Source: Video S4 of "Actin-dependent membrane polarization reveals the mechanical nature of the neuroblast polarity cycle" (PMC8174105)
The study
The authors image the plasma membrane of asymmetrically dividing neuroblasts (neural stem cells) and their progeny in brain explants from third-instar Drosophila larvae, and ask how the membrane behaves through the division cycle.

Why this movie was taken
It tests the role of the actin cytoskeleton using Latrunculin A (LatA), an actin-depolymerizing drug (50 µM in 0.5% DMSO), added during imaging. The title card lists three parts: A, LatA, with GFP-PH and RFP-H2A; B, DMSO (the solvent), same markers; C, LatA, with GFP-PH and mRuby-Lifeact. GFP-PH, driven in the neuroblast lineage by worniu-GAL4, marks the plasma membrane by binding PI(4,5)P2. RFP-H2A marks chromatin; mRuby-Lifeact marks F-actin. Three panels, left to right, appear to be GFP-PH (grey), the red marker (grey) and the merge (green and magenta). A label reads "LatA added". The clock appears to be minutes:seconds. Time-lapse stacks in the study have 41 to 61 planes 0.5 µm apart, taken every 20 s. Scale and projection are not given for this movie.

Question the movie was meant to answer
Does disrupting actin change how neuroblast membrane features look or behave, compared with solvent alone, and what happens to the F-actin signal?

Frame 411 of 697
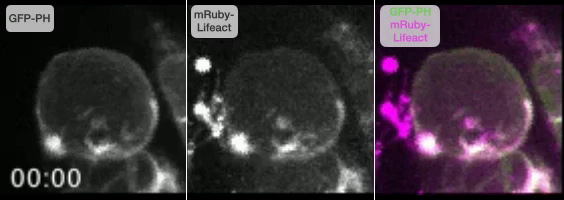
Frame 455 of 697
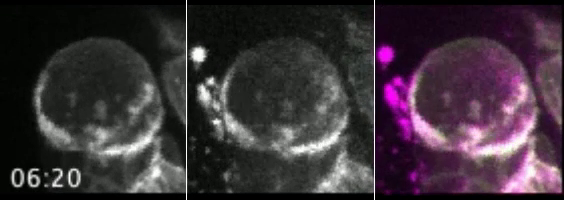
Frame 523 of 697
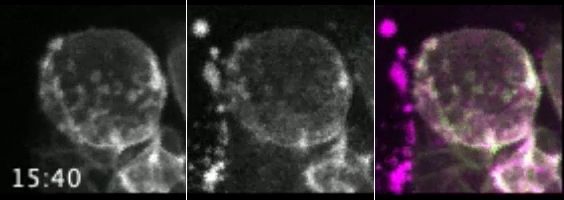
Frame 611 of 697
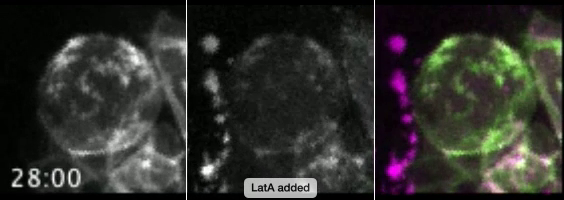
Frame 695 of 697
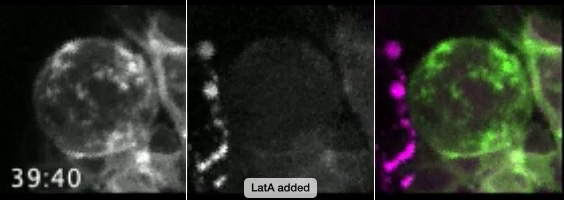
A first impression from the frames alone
PI(4,5)P2-rich patches hold their positions for over 11 minutes without detectable F-actin. Seen: neuroblast Lifeact is near background by about 31:20-34:00, yet GFP-PH patches keep nearly the same arrangement to 39:40. Established: folds supported only by actin should relax when filaments are lost. Inference: moving the patches and holding them are separable, and holding may use curvature, lipid composition, septins, adhesion or residual LatA-resistant filaments. Persistence after Latrunculin B has been reported, so the holding mechanism is the open part.

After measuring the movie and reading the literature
Membrane patches stay put after actin loss
When a drug dissolves the actin skeleton of a fly neural stem cell, bright patches of its surface membrane stop moving but largely keep their arrangement for over ten minutes, as the authors of the movie already reported.

Fly larval neural stem cells carry bright membrane patches that actin normally sweeps over their surface. The first reader noticed that after Latrunculin A the patches keep their arrangement for over 11 minutes although the F-actin reporter has almost gone.

What cannot be tested comes first: nothing in these movies measures membrane tension, scaffolds or true filament content, so what holds the patches remains unknown.

The observation itself holds, in the single neuroblast with an F-actin reporter. After correcting about 6 pixels of drift, the pattern at 38:50 correlates at 0.77 with that at 28:00, against 0.08-0.22 before drug and at most 0.36 for rotated controls. Regions moved together, and equal-length comparisons before drug gave only 0.10-0.24. Patches did not fade or clearly broaden. Lifeact patch contrast meanwhile fell from 2.1 to 1.14.

Several measurements limit the claim. Averaged late frames still contain a faint Lifeact pattern matching the membrane, which could be filaments, free probe or bleed-through. Bleaching contributes, and the debris spot is a weak control. Patches slowed while Lifeact was still falling. The pattern is not perfectly rigid. The cell's stage is unknown, so natural interphase calm was a rival; one untreated interphase cell lost its pattern faster, to 0.41-0.54 within 5-8 minutes.

Persistence repeats in both other LatA neuroblasts examined, neither with an actin marker: part A, whose chromosomes still align and separate, and Video S10, where membrane correlation is 0.52 and aPKC 0.62 at 20:20. The dividing solvent-control cell loses its pattern.

This is not new. The source paper says domains become nearly static in 15 LatA-treated neuroblasts, are themselves unaffected, and persist without F-actin, citing this two-colour movie. Figure 2F plots it and Figure 4F builds on it. Another laboratory described patches remaining visible after Latrunculin B.

The reader's inference is therefore half supported. That movement needs actin and persistence largely does not is seen here and is the authors' own conclusion. A separate holding mechanism is untested. I favour leftover membrane folds or protrusions that nothing moves or stretches, at about even odds. Several markers label the features, but cyclodextrin removes them (Fig 1F), so lipid composition may contribute. The absence of softening counts somewhat against passive folds. Residual filaments, scaffolds and adhesion stay open.

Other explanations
1. Lipid composition or a curvature scaffold (septin, BAR) holds them, about 20%: for, cyclodextrin removes small domains and no softening is seen; against, no scaffold was imaged and cyclodextrin is not specific to holding. 
2. Residual LatA-resistant filaments, about 15%: for, weak Lifeact co-pattern (r 0.46-0.49); against, its slope is about 8% of the earlier value. Free probe or bleed-through could look the same. 
3. General arrest or loss of viability, about 5%: for, everything becomes static; against, part A chromosomes align and separate after LatA. Viability is not shown in part C. 
4. Adhesion to neighbours, about 5%: not testable. 
5. Natural interphase quiet, about 3%: for, part C stage is unknown and the paper calls interphase relatively static; against, untreated interphase loses the pattern faster (one cell) and part A is mitotic. 
6. Drift, repeated frames, saturation or scaling, about 2%: checks argue against. 
Bleaching contributes to the Lifeact fall but should not by itself lower a background-subtracted patch ratio.

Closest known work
Nearest: PMC8174105 (the source, opened): same movie and same conclusion in more cells; left over is only my measurement of pattern, contrast and residual Lifeact. 
PMC10331462 (opened at matching passages): Latrunculin B in prophase neuroblasts with PLCdelta-PH::GFP gives disorganised apical membrane patches that remain visible later in mitosis; same marker, different drug and laboratory, no pattern tracking in the passages read. 
PMC8641948 (opened at matching passages): localised aPKC enrichments remain after LatA or cytochalasin D, attributed to membrane enrichments; follows aPKC, not membrane. 
PMC6524966 (opened at matching passages): LatA blocks aPKC patch growth and coalescence; no membrane marker in those passages. 
PMC6679585 (abstract; two word searches of the text gave no persistence test): worm PIP2 'domains' are filopodia.

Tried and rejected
Frozen ending: rejected. Image-frame immobility: rejected, the cell drifts about 6 px. First Lifeact/GFP comparison was misregistered by 2 px and redone. S10 seemed to lose its pattern because drift left the search window; a wider search recovered it. 'No detectable F-actin': too strong. 'PI(4,5)P2-rich': not shown as lipid enrichment, since other membrane markers label the same features. Slow relaxation: looked for as broadening or fading and not clearly found. Interphase quiet alone: disfavoured by one untreated cell.

